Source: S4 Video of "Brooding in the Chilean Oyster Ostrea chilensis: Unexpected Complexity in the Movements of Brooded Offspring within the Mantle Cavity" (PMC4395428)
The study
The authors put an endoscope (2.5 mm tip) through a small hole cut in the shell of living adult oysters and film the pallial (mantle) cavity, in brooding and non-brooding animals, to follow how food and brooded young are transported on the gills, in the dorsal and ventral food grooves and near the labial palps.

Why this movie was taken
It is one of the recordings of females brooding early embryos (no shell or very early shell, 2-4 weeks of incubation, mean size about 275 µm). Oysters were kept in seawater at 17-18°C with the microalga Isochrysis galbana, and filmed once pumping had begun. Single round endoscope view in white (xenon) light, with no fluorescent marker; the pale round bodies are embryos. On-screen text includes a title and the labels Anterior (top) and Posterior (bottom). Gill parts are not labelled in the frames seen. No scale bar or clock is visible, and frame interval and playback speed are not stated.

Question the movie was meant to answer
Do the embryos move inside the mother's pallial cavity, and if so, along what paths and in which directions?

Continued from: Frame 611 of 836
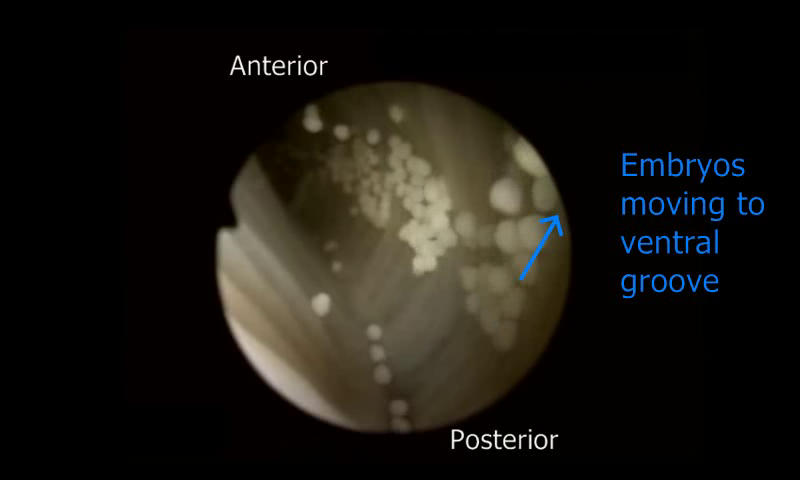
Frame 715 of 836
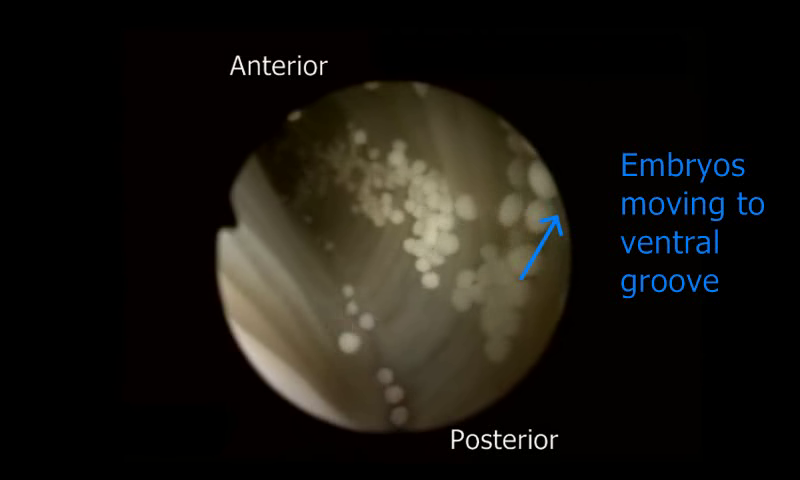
The large embryo that strayed from the dorsal groove file turns back. It edges anteriorly beside the groove, pauses, then speeds up posteriorly for about three of its diameters, at several times its outward pace. It passes beside the close trio as that trio advances about four diameters toward the mother's palps. It was largest at its turning point, so it had probably risen into overlying water that flows posteriorly, either an eddy or the mother's own counter-current. Two embryos behind the trio advance about two diameters and another follows, so the groove beneath goes on conveying anteriorly.

The descended embryo and the leader fade from view far along the groove, with the first follower close behind.

On the margin, large embryos still arrive from the anterior side and move posteriorly, opposite to the ventral-groove arrow. The row bridging them to the cluster largely clears; its members may have joined the cluster or left ventrally, but cannot be followed reliably. One shifts anteriorly by about a diameter beside the dense group, a weak sign of return flow. The group's posterior tip lengthens without releasing an embryo.

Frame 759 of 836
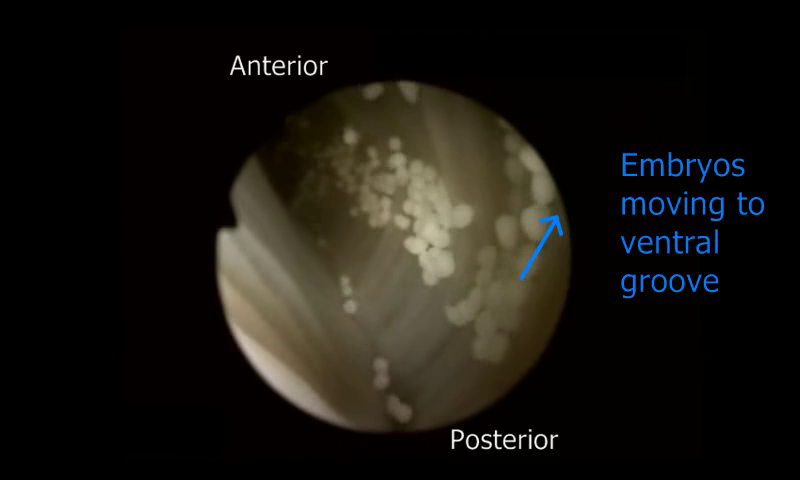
The stray embryo completes a loop back to the dorsal groove. It slips posteriorly past all the embryos of the queue in turn, overlapping each of them, and most likely comes to rest as the last one at the posterior end. It shrinks to about the size of its neighbours as it arrives, so it has probably dropped back to the depth of the groove. An embryo can therefore leave the file, ride back over it and end where recruits enter. Meanwhile the trio ahead advances toward the palps by one to two diameters, its rear members catching up, so a ciliated groove still conveys anteriorly beneath the posterior-going water.

On the lamella, a large embryo slides to the dense group's posterior tip, making it more compact, and the one flanking the group closes against it. The marginal cluster stretches posteriorly and toward the groove, with a lobe of embryos projecting from its edge but not released. Cilia or water drag probably shift them while contact with neighbours holds them.

The large marginal embryos also creep posteriorly, against the ventral-groove arrow, and new ones enter anteriorly. Ventral delivery is therefore still not shown here.

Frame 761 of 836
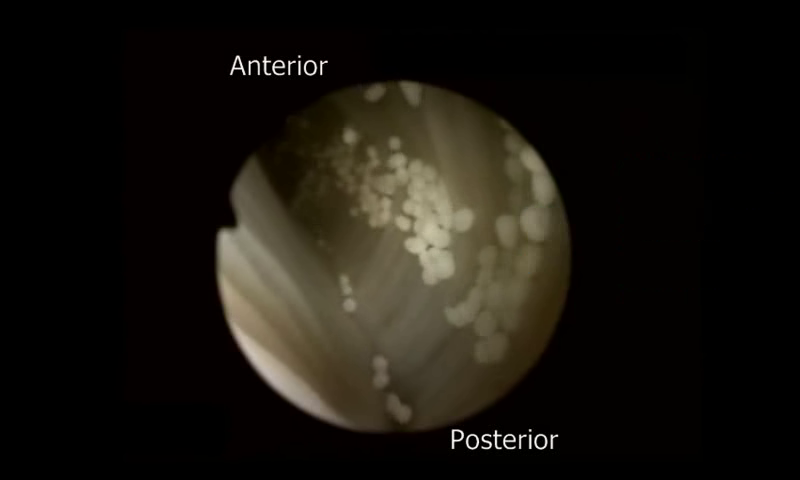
The brood barely moves over these two frames. The last embryo of the groove trio may edge toward the mother's palps, and the embryo flanking the dense group may slip posteriorly, each by only a small fraction of its diameter. These steps fit the directions already seen but are too small to judge the pace of ciliary or water-borne transport. The gill folds also stay still, so there is no sign of a maternal contraction.

With the authors' arrow gone, the large marginal embryo it partly covered is seen whole, still in line with the embryos anterior to it and next to the marginal cluster. It has not turned off toward the ventral groove, and no other embryo was hidden in transit beneath the arrow. Ventral delivery therefore remains the authors' reading of the route; it may occur intermittently or beyond the view, but it is not shown here.

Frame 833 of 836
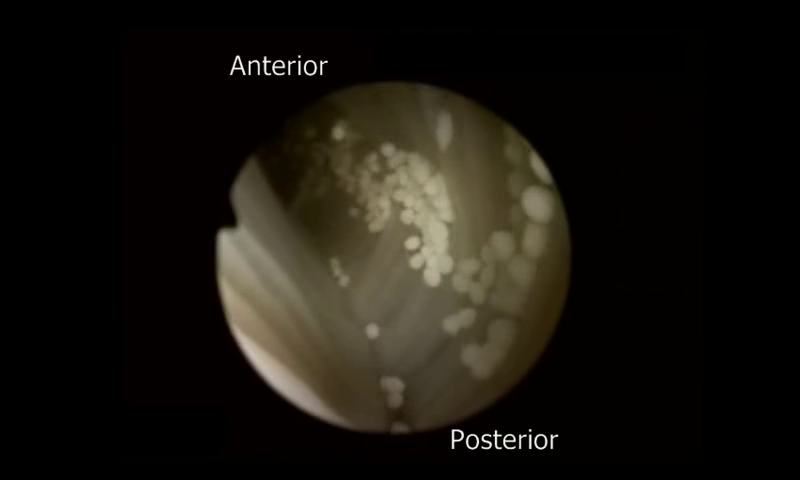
The dense group releases embryos onto the neighbouring lamella. The embryo flanking it slips free and travels posteriorly, while another detaches from the group's tip, and both come to rest in the marginal cluster. This shows the direct transfer I had only suspected, without the longer labelled loop. Meanwhile, a large embryo from the anterior side joins the group's anterior end, so the group gains and loses members. The marginal cluster breaks into smaller clumps, suggesting weak, reversible cohesion.

In the dorsal groove, the trio advances roughly two diameters toward the palps. One embryo leaves the queue and also gains about two, but its neighbour stalls, slips slightly back and bunches with those behind. The embryo at the tail, probably the one that had ridden back, now creeps anteriorly by almost a diameter, and another enters behind it, so it seems to have rejoined the groove traffic. Local grip or flow probably gates each departure.

An embryo stands out at the group's groove-facing edge without descending. The brood therefore circulates, probably by maternal cilia and water currents; delivery to the ventral groove remains unfollowed in this view.

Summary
A brooding female Chilean oyster keeps her early embryos circulating over her gills as separate bodies, probably carried by her cilia and pallial water; no beating cilia are resolved. From the first frames embryos drift posteriorly past a dense group on the gill, while a small clump already creeps anteriorly in the dorsal groove. Embryos then enter that groove from its posterior end in single file and move toward her palps to frame 833, at changing individual speeds. Two embryos leave the groove-facing edge of the dense group and descend obliquely to the groove (frames 419-563); one meets the file's leader and moves on with it (563-607). Another embryo leaves the file (419-563), travels beside it, turns back near frame 680 at several times its outward pace, and most likely ends at the tail of the queue (by 757). On the neighbouring lamella, large embryos enter from the anterior side and creep posteriorly into a cluster that packs, stretches and finally splits. The dense group takes in embryos anteriorly (251-355, 419-457 and 761-833) and releases others into that cluster (761-833). The gill folds stay still, so repeated contraction is an unlikely driver. The film repeats each picture for a few frames, so the shortest intervals do not show pauses in transport.

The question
Yes, the embryos move, individually and along different tracts. Anterior transport in the dorsal groove is well shown throughout, and so is posterior drift along the neighbouring lamella. Descent from gill to dorsal groove is followed for two embryos, and a return from beside the groove to its posterior end for one, with some doubt about identity where it overlaps the queue. Transfer from the dense group to the lamella appears between frames 761 and 833, and a short anterior creep there between 459 and 563. Delivery to the ventral groove rests on the authors' label and arrival at the palps on their arrow; neither is in view. The "micro-circulation cycle" is therefore supported in several linked segments around the dorsal groove, but no single embryo is followed through the ventral route.

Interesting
1. An embryo leaves the groove file, looks larger as it approaches the endoscope, then runs back posteriorly over the anterior-going file (frames 457-757). Faster posterior water probably overlies the slow ciliated groove. In another recording of this study embryos likewise move both ways at once, and the authors name the posterior flow a female counter-current. The reversal is clear, the driver here uncertain; tracer beads at several depths would map the flow.

2. Groove embryos change speed and spacing, and some stall while a neighbour departs (frames 201-457 and 761-833). This argues against one stiff mucus cord and suggests that local grip or flow gates departure. Red particles in a companion recording also drift anteriorly along the dorsal groove and toward the ventral one, so embryo swimming is not needed for these directions. Mucus staining, and killed embryos or beads of matching size and density, would separate the remaining causes.

3. Clusters on the lamella gain, lose and split embryos (frames 563-833), suggesting weak, reversible holding that might turn the brood over and help oxygenate it. The regrouping is clear, the function a guess. In another oyster serotonin speeds and dopamine slows the lateral gill cilia (PMC4968879), so tracking marked embryos and measuring oxygen inside clusters while slowing those cilia would test it.

